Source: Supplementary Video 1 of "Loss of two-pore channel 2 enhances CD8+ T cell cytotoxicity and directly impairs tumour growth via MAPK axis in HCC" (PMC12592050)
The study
The authors compare wild-type cancer cells with cells lacking one of two lysosomal ion channels, TPC2 or TRPML1 (ML1), and measure, among other things, lysosome properties and the pH around internalised particles.

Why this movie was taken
It is one of a set showing single-particle tracking in each cell line. This one should be wild-type Hep3B human hepatocellular carcinoma cells, given silica pH-sensor microparticles carrying pH-sensitive FITC and the reference dye RBITC. Single panel: grey transmitted-light-type view of the cells with a computed overlay for one particle, a filled disc for its position and a line for its path, coloured by local pH (cyan = neutral, magenta = acidic). Confocal time-lapse at 37 °C and 5% CO2; such experiments ran over 15 h, but the frame interval and the span of this clip are not stated and no clock is printed. Scale bar 5 µm.

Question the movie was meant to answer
How does the tracked particle move, and does the local pH it reports change over time?

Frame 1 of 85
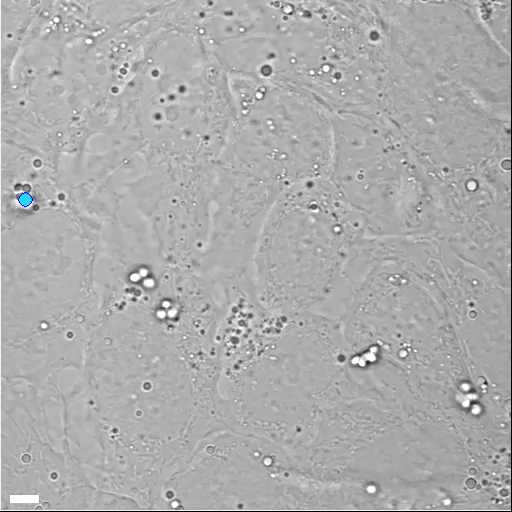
These appear to be wild-type Hep3B hepatocarcinoma cells, packed into a confluent, flattened layer in which cell borders show as faint ridges and several nuclei as smooth, granule-free rounded areas. Around the nuclei the cytoplasm is crowded with granules and round droplets, probably lipid droplets together with endolysosomes, which unlabelled contrast cannot separate. The highly refractile clusters of beads a micrometre or two across are probably silica sensors.

Cells normally engulf such particles into a membrane-bound compartment, which motors move along microtubules while it matures by fusing with endosomes and lysosomes. The V-ATPase pumps protons in, and counter-ion fluxes help set the final pH. Lysosomal TPC2 and TRPML1 release cations, including Ca²⁺, that influence fusion, trafficking and ion balance, so this cell line provides the baseline for the knockouts. Acid dims FITC, while RBITC serves as the reference, so their ratio reports the pH around the particle.

The tracked particle now reports near-neutral surroundings. It lies beside the edge of a nucleus, among several dark droplets, and has no path yet. It could still be on the cell surface, or inside a compartment that has not acidified; this flat view cannot tell which. Its perinuclear position alone does not prove uptake.

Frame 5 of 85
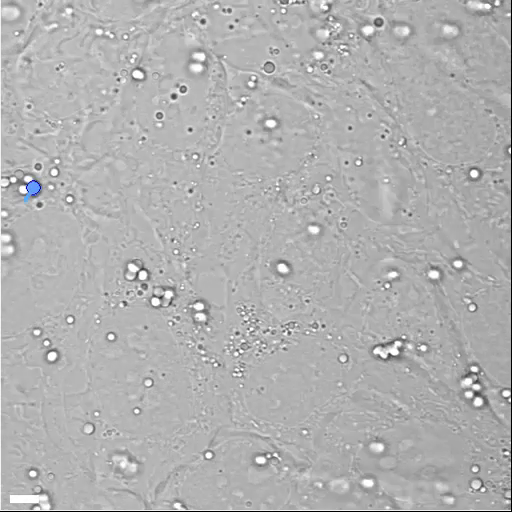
The compartment around the tracked particle is probably starting to acidify: the reported pH moves toward acid at each of the first three steps, covering about a fifth of the displayed scale, then holds over the last two frames. The particle is therefore probably already enclosed or closing, since the medium would buffer protons around an exposed bead. An early endosome-like stage with active V-ATPase would fit. A shift this steady in one direction is unlikely to be ratio noise alone, though one particle over five frames leaves that open.

The particle also moves about 2.5 µm away from the nuclear edge, mostly in the middle of the interval, while nearby droplets shift less. Motor transport is possible, but so is drag by the moving cell cortex or cytoplasm; the bead chain in another cell travels farther.

Meanwhile, more beads come into view over the cells, some blurred before sharpening, probably sedimenting from the medium, so loading appears to continue. Many droplets that looked dark now look bright, probably from a focus shift, so droplet darkness in my first note does not indicate composition.

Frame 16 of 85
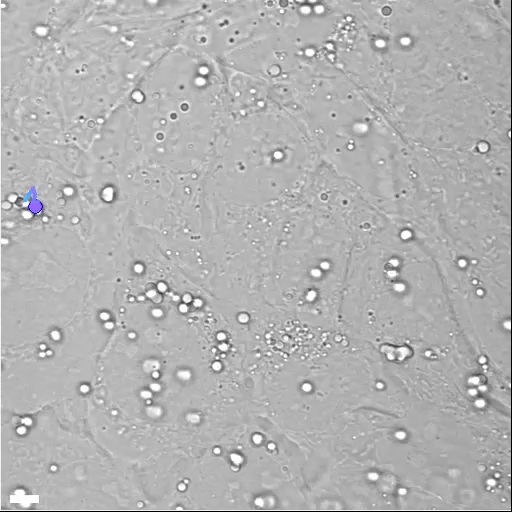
The compartment around the tracked particle is very likely acidifying: its reported pH drops another clear step early in the interval, to about the middle of the displayed scale, then goes on creeping toward acid much more slowly to the end. A shift that persists and continues this long makes ratio noise very unlikely and supports an enclosed particle. V-ATPase is probably pumping only slightly faster than protons leak out, as in a maturing phagosome or early-to-late endosome. Lysosome fusion may contribute, but the overlay cannot show it.

The particle reverses its earlier direction and moves about 3 µm back toward the nucleus, in small steps. Several neighbouring beads and the nuclear edge shift a similar way, so cell or cytoplasmic movement probably carries much of this displacement; independent dynein-driven transport is not established.

Elsewhere, beads keep accumulating over the cells, including one that remains over a nucleus and probably lies above it. Loading therefore continues, and each particle may acidify on its own schedule.

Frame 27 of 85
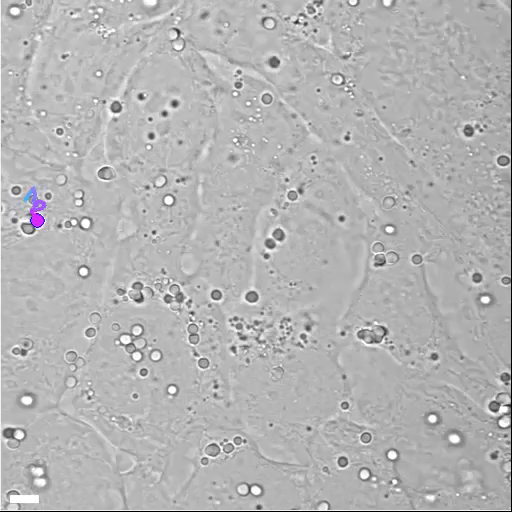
The compartment around the tracked particle acidifies in a second, faster phase: its reported pH first continues its slow creep, then falls sharply over the last three steps and arrives about 85% of the way to the acid end of the displayed scale. This two-speed, sustained fall makes an exposed bead very unlikely and fits a late endosome-like or lysosome-like stage. Probably fusion brings in more V-ATPase and lysosomal membrane, with counter-ion flow letting pumping continue, but neither is visible here, and without the pH scale values, lysosomal pH is not established.

The particle first makes a small loop, about 2 µm out and back, then moves roughly 2 µm in the direction of the nucleus as acidity rises. The nuclear edge appears to recede by a similar distance, so the gap does not clearly close. Beads and the granule cluster in the neighbouring cells mostly move in other directions, so whole-field drift does not explain this. Movement of the tracked cell or its nucleus probably carries much of the displacement; dynein transport remains possible.

Beads over another cell's nucleus draw closer together, probably carried by surface or cytoplasmic movement. Bead contrast changes again with focus.

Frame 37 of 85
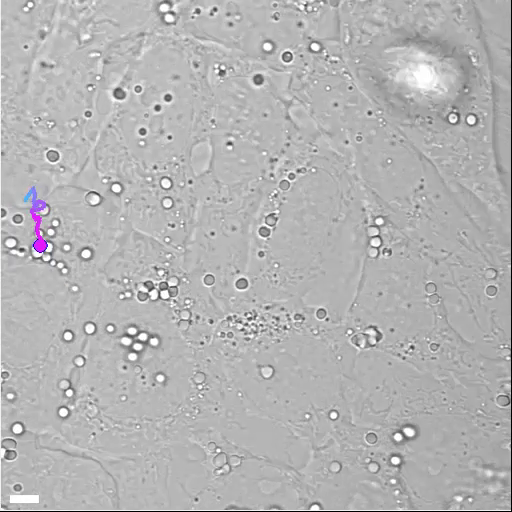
The compartment around the tracked particle keeps acidifying, now slowly: its reported pH moves from about 85% to about 90% of the way to the acid end of the displayed scale. This levelling suggests V-ATPase pumping is coming into balance with proton leak, as in a late endosome or phagolysosome.

The particle first lingers, then travels about 4 µm further in the same general direction and ends in a crowd of beads and granules beside the nucleus. Dynein could draw an acidified compartment there, but several neighbouring beads and the nuclear edge itself appear to shift the same way by similar distances, while the granule cluster in a more distant cell barely moves. That favours the tracked cell, with its nucleus, moving and carrying them together. Most of the acidification came before this run, so the run was not needed for it.

Next to another nucleus, a compact bead group rearranges into a row, so those beads are not rigidly bound together. A large, blurred bright body appears only in the last frame, possibly a rounded or detached cell above the layer; its identity is unclear.

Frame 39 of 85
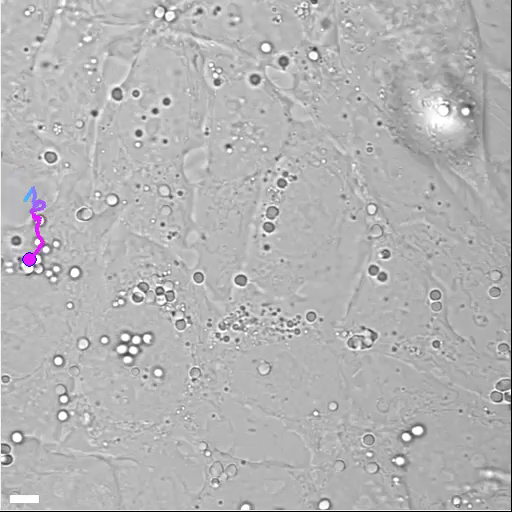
The tracked particle's compartment stays acidified: its reported pH remains at the acid end of the scale, with no sign of proton leak or recycling to a neutral compartment. It turns and travels about 3 µm, in two similar steps. Nearby beads shift much the same way, whereas the granule cluster in the more distant cell hardly moves. This again favours cell or cytoplasmic movement carrying the group, although shared dynein pulling on several compartments would look similar.

Beside another nucleus, the bead row splits and spreads to roughly twice its length, so local forces act differently on its members, whether from motors or a deforming cell edge.

The large bright body persists and shifts about 8 µm, mostly in the second step, while two beads move slightly toward it and end up overlying it. Its surroundings now taper into the layer, so it is probably a thickened or rounding, still-attached cell. Mitotic entry, contraction or dying could each cause this; no chromosomes or blebs distinguish them, and a loose cell above remains possible.

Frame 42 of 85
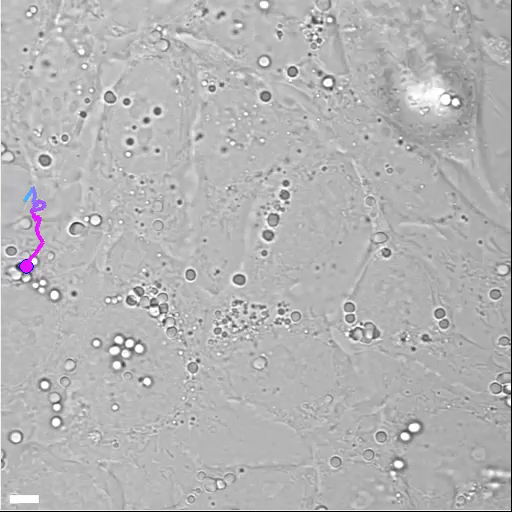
The tracked particle's compartment remains acidified, its reported pH still at the acid end of the scale, so proton pumping apparently keeps up with leak. Its travel nearly stalls: it covers only about 1 µm, with each step shorter than the last. A nearby bead moves about 5 µm at a steadier pace and ends closer to the crowd, so shared drag on a rigid group no longer explains all the motion here. The particle may be caught among its neighbours, or motors and deforming cytoplasm may pull each bead differently.

Beside a cell border, a bead pair travels about 7 µm toward a larger bead cluster, turning as it goes, while beads farther up the same border shift by only about 1 µm. Such local, directed movement fits motor transport if the pair is internalised, or cortical flow if it is still on the surface.

The bright body shifts about 4 µm and becomes irregular, leaving its two beads near its edge as they draw together. It has not become a clean sphere, which makes mitotic rounding less convincing.

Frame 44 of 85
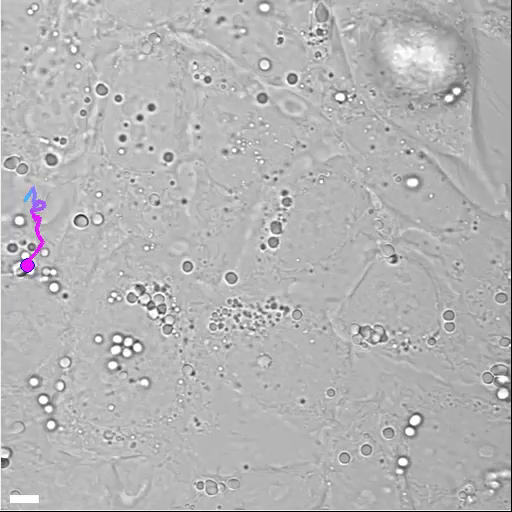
The tracked compartment holds its acidity and has now almost stopped: the reported pH stays at the acid end of the scale while the particle moves only about 0.3 µm. Two small neighbours shift about 2 µm past it, so it is no longer simply riding with local flow. It is probably held among the perinuclear beads, by crowding, tethers or opposing motors. Its steady reading shows that maintaining acidity does not require continued travel.

At the cell border elsewhere, the bead pair completes its approach and joins the larger cluster, mostly in the first step. That fits inward transport and gathering, but contact does not show that compartments fused. A bright bead or doublet appears over another cell and stays, probably newly settled.

The bright body shifts about 6–7 µm and becomes rounder, while its two beads stay near its edge and turn. This weakens my last note's case against mitotic rounding; without visible chromosomes, a detaching or dying cell remains possible.

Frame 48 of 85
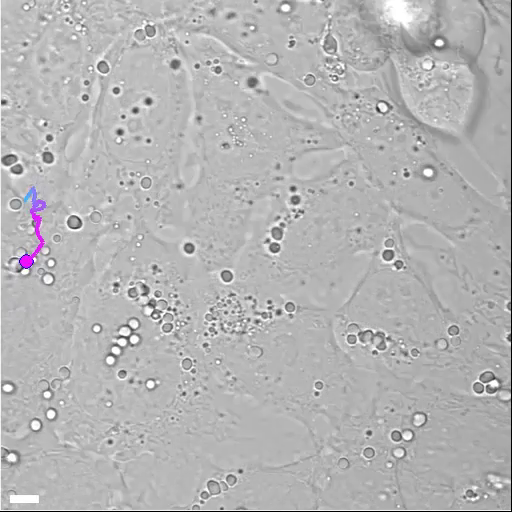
A cell in the layer beneath the bright body draws in and pinches apart, probably by dividing. Its margins pull inward to a long tapered tail over the first frames, then a deep notch cuts in beside the two beads. By the end, a granular, sharply edged lobe stands clear of a second rounded lobe, with a third bulge possibly part of the same cell. Its cytoplasm was already coarsely granular with no nuclear outline visible, as in mitosis. Cytokinesis would fit, perhaps into more than two parts, but I cannot follow its chromosomes, and overlapping neighbours contracting apart remains possible.

The bright body travels about 8 µm and hides part of this, so it may be the rounded part of the same cell or a separate cell above. The two beads separate by about 4 µm and stay with the layer.

The tracked compartment stays near the acid end of the scale and held in place, jittering by under 1 µm while beads around it rearrange. This supports confinement among the perinuclear beads, with V-ATPase still offsetting leak.

Along several cell borders, smooth granule-free patches appear or enlarge, to about 10–12 µm. These are probably gaps opening as neighbours pull apart, though thin lamellae or large vacuoles would look similar.

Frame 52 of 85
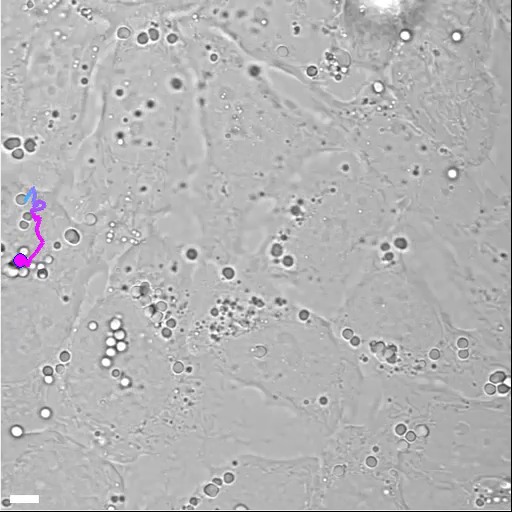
The lobes that pinched apart beneath the bright body now flatten and respread as separate cells, as daughter cells do after mitosis in other adherent cultures. First the rounded lobes stand side by side with smooth space and thin strands between them. Their sharp margins then soften, and by the last two frames they have become thin, textured sheets. Renewed adhesion and actin-driven spreading would explain this, and it strengthens the division reading, perhaps into three rather than two. Separation of overlapping neighbours is not excluded. The bright body mostly leaves the view, while the two beads stay on the layer.

The tracked compartment stays acidified and confined: its reported pH remains near the acid end of the scale while the particle creeps only about 1 µm and neighbouring beads close in around it. Its V-ATPase probably continues to match proton leak, and the surrounding beads or tethers probably limit its movement.

Several smooth patches along cell borders narrow, fade or change shape, while another appears, so they behave like transient gaps or thin lamellae rather than permanent holes. Small refractile granules also gather near one border, perhaps by vesicle transport, although focus could contribute.

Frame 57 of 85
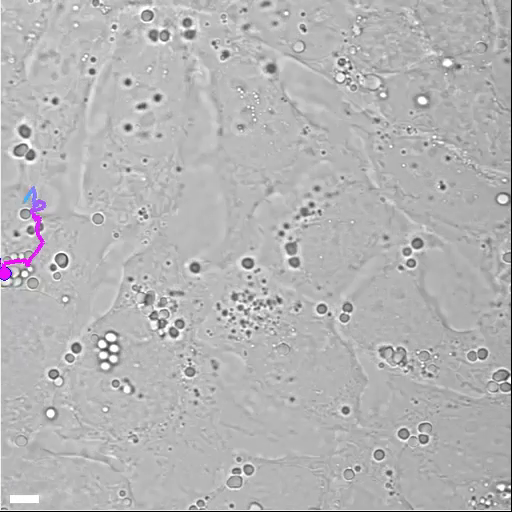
The tracked compartment breaks out of its confinement without losing acidity. After almost no movement at first, the particle jumps about 3 µm in one step, then creeps 1–2 µm in a new direction, while its reported pH stays close to the acid end of the scale. The tethers or crowding I proposed therefore release or shift. Nearby beads, including one that travels about 4 µm toward the crowd, mostly take a different direction, so the jump is not simple shared drift. A burst of motor transport or a push from rearranging beads would both fit. The particle now sits at the edge of the view.

Over another nucleus, the loose bead column packs into a compact double row, probably gathered by surface or cytoplasmic flow. Several smooth patches between cells lengthen or widen, supporting continued remodelling of cell contacts.

The bright body partly returns, then vanishes within one step. This favours a loosely attached or floating cell above the layer, distinct from the layer cell that pinched apart. The respread cells left by that event now meet along thin borders that divide their area into about three territories, which would fit a division into three, although one may be an older neighbour.

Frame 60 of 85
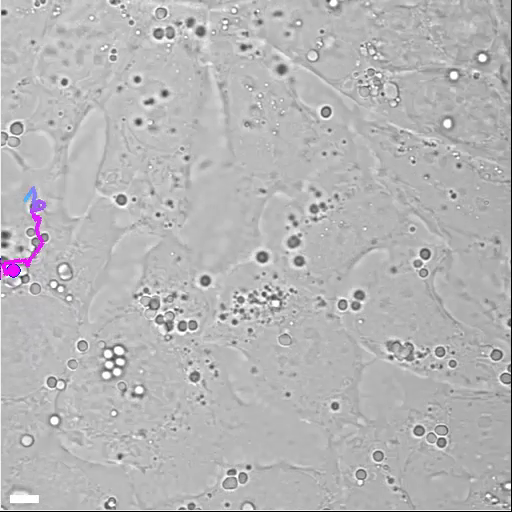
The cells are pulling apart or remodelling their contacts more strongly, while the tracked compartment stays acidified. Beside the tracked cell, a slim smooth strip widens over successive steps into a sharply edged patch about 6 µm wide and 20 µm long. A second patch below it broadens steadily, and a rounder one appears beside a bead trio. Growth this progressive makes focus an unlikely cause. Actomyosin tension opening gaps would fit, but spreading thin lamellae remain possible, since the contrast cannot tell bare substrate from granule-free cytoplasm.

The particle first barely moves, then backtracks about 1.5 µm into the perinuclear crowd, mostly in the second step, with its reported pH still at the acid end of the scale. Its escape in my last note was therefore only a short excursion. Many beads elsewhere shift a similar way, though some move oppositely, so moving cells probably contribute to the return, and a motor reversal is not needed.

A bead appears over another cell in the last frame, probably newly settled.

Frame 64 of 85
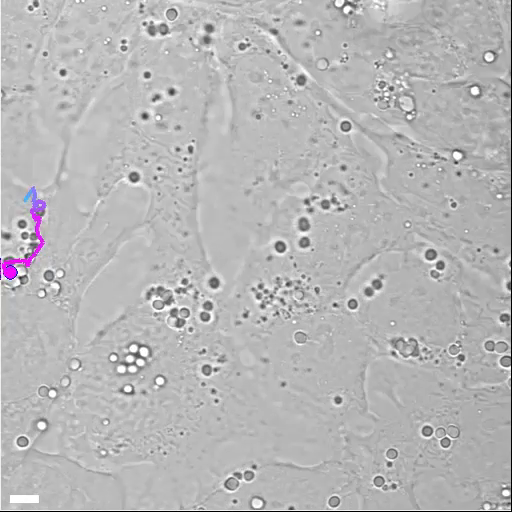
Neighbouring cells are moving in different directions and deforming, while the tracked compartment stays acidified and confined. The particle only jitters, ending about 0.6 µm away with its reported pH still at the acid end of the scale. A nearby bead group draws roughly 3 µm closer to its perinuclear crowd, supporting renewed trapping rather than escape.

The central granule cluster and many beads move about 4 µm away from the tracked cell, whereas beads in the cell below shift 2–3 µm the opposite way. This divergence fits traction or contractility pulling on weakened contacts. However, one smooth patch expands with a rounded front, carrying a bead about 4–5 µm at its rim. Such a front fits an actin-driven lamella at least as well as an opening gap, so not all the smooth patches are necessarily separations.

The bead pair beside the granule cluster turns steadily through nearly a right angle. Over another nucleus, the packed array travels together and a seventh bead appears at its side, probably gathered in, though focus may contribute.

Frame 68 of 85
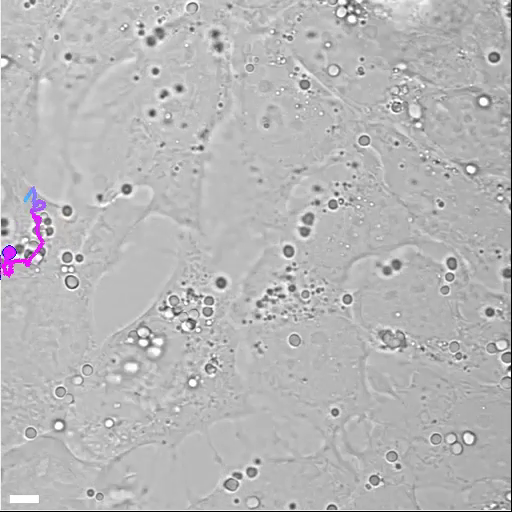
The bead-laden cell beside the tracked one probably enters mitosis. The granule-lined rim of the smooth nuclear area under its bead array breaks up and is no longer distinct, while the region becomes mottled, as expected when the nuclear envelope disassembles. A focus change could hide the rim, and no chromatin label confirms it. The packed bead array bends into a curved chain, then splits: the leading beads approach a granule-rich cluster in the same cell while two lag and blur, perhaps at another height.

The tracked particle moves about 3.5 µm back toward its earlier perinuclear path, mostly in the last two steps, and parts from the bright beads that had stayed against it. Many neighbouring beads move about 4 µm, but more toward the adjoining cell, so shared drag explains only part of its motion. In those same steps the reported pH eases back from the acid end by about a tenth of the scale, its first sustained reversal. Slight proton loss would fit, but so would a changed focus or the track passing to a neighbouring bead.

The smooth patch between these cells widens to roughly 10–12 µm. Tension opening a contact or a spreading lamella still fits. The long strip nearby loses its sharp edge, so contacts may be both opening and resealing.

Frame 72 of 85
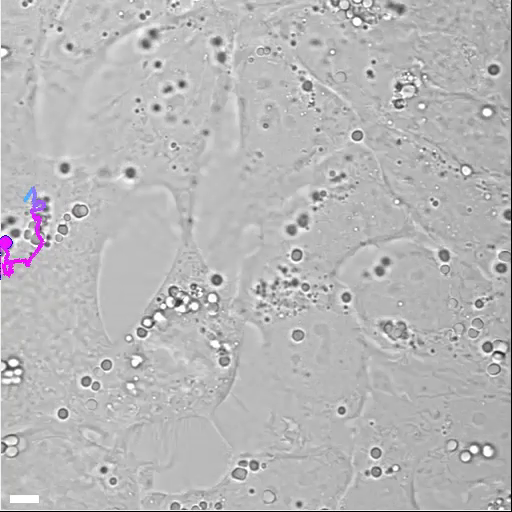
The bead-laden cell beside the tracked one contracts into a tapered shape, probably as early mitotic rounding. Its edges sharpen and bow inward between the smooth areas, and by the last frames its upper end is drawn to a thin strand. Fine fibres appear along its lower border. Inside, no nuclear outline is visible; a faint, slanting bright band begins to show across the middle, with beads and granules lying to its sides. Gathering chromosomes would fit, but the band is still indistinct. Inward-curved edges meeting at points fit actomyosin tension between remaining adhesions. The adjacent smooth patch also extends upward as its former border fades, so I now doubt a nucleus coming into focus there.

The tracked compartment's reported pH stays slightly back from the acid end, with a partial return toward it, while the particle creeps under 2 µm. In contrast, a nearby loose bead group travels about 12 µm along the crowd's flank while its members rearrange. Such sustained, local movement fits motor transport if they are internalised, or cortical flow if not.

The split array's leading beads join the granule-rich cluster almost at once and line up along the cell's edge, suggesting gathering by shared flow or transport.

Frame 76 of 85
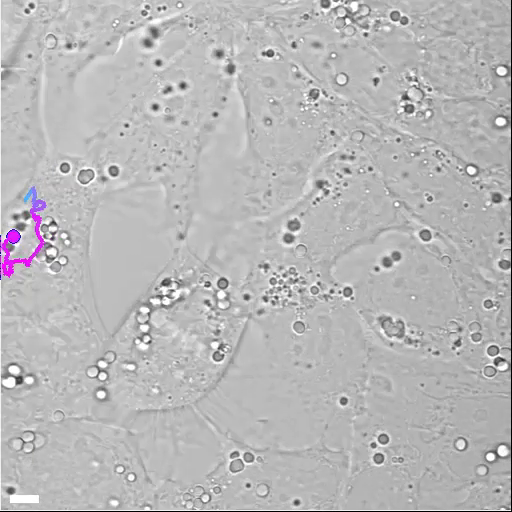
The bead-laden cell beside the tracked one is very probably in mitosis, near metaphase. The bright band across its middle sharpens into a straight plate about 10 µm long and 2–3 µm wide, with clearer cytoplasm on either side and beads and granules kept to the margins. A chromosome plate held by a spindle would look like this, and small particles would be excluded from the spindle. No chromatin label confirms it. Around it, the cell keeps rounding: its lower border draws into a smooth, sharply edged arc with fine fibres radiating outward, while its upper end stays pinned to the thin strand. Such fibres resemble retraction fibres, membrane threads left at old adhesions as actomyosin pulls the edge in. The adjoining smooth patch sharpens to a point where cell edges meet, suggesting that tension concentrates there.

The tracked compartment stays near the acid end of the scale as the particle creeps about 2 µm back toward its earlier path. The loose bead group nearby splits: a large body, probably a bead doublet, moves about 5 µm away mainly in the first step, while smaller beads pack against the crowd. Local forces therefore still act differently on close neighbours, and shared drift cannot explain both movements.

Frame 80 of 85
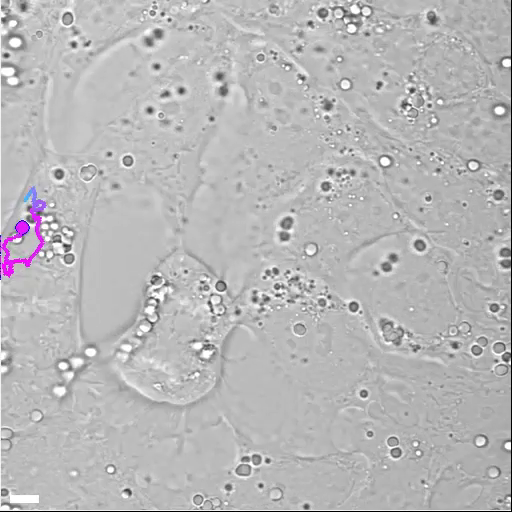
The bead-laden cell very probably passes from metaphase to anaphase. Its bright plate persists for two frames, then breaks up and is replaced in the last frame by two bands roughly 12 µm apart, one toward each end of the cell, with clear cytoplasm between them. A spindle pulling sister chromosomes to opposite poles would produce this, and cell death or simple retraction would not. At the same time the flanks draw inward and the lower edge becomes a thick, bright rim, as expected if cortical tension raises the margin of a mitotic cell. Fine fibres still radiate from that edge, while the upper tip stays tethered by the thin strand.

On the tracked cell's side, the smooth patch's pointed lower end opens into a broad base. A bead group just beyond moves about 5 µm away from the dividing cell, mostly in the last step, so the contact there probably gives way. A new concave gap opens on the opposite flank.

The tracked compartment stays near the acid end of the scale. Its particle creeps about 2 µm toward its starting area, pausing midway, while two neighbouring bead groups merge, suggesting continued gathering.

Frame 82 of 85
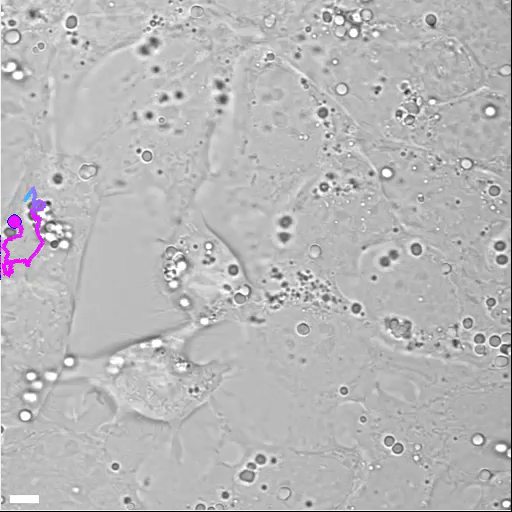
The bead-laden cell pinches into two lobes by cytokinesis. Both flanks indent at mid-length in the first step, between the two separated bright bands, leaving a waist of roughly 6 µm. By the second, only a narrow bridge joins the lobes, with smooth space running in on either side. The order of plate, two bands, then a furrow midway between them makes this very probably a division, with an actomyosin ring pulling inward where the spindle midzone lay. Overlapping neighbours separating would not explain that order.

Each lobe keeps some beads, so internalised cargo would be divided between daughters. The lower lobe loses its thick rim and gains tapered points, as if it is starting to respread. A thin arm still links it toward the tracked cell, and the beads there shift another 5 µm or so away, mostly in the second step.

The tracked compartment stays near the acid end of the scale, moving about 2 µm away from the neighbouring bead crowd.

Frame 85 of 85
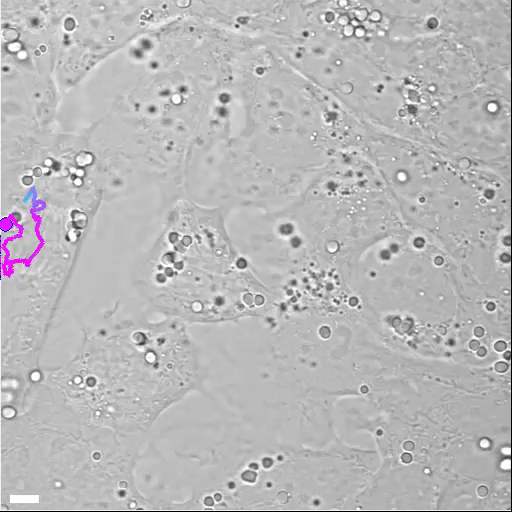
The two daughter cells flatten and respread, as after mitosis in other adherent cultures. The bridge thins to a strand in the first two steps and is no longer distinct at the end, although the daughters still lie against each other. The lower one's margin softens into a granular sheet, while beads packed along the upper one's edge loosen. Renewed adhesion and actin-driven spreading probably drive this. The upper daughter appears to hold more beads than the lower. Reformed nuclei are not yet distinct.

The tracked compartment stays near the acid end of the scale and drifts a little over 1 µm to the edge of the view. In the last step, its neighbouring crowd apparently splits: one group lies several micrometres away, another by the cell border. Gathering is therefore reversible.

Overall, acidification comes early and at uneven speed, approaches the acid end, and then holds through stalls, reversals and bursts with only a slight late easing. Sustained pumping against leak fits this baseline, but one particle cannot establish TPC2 or TRPML1 roles.

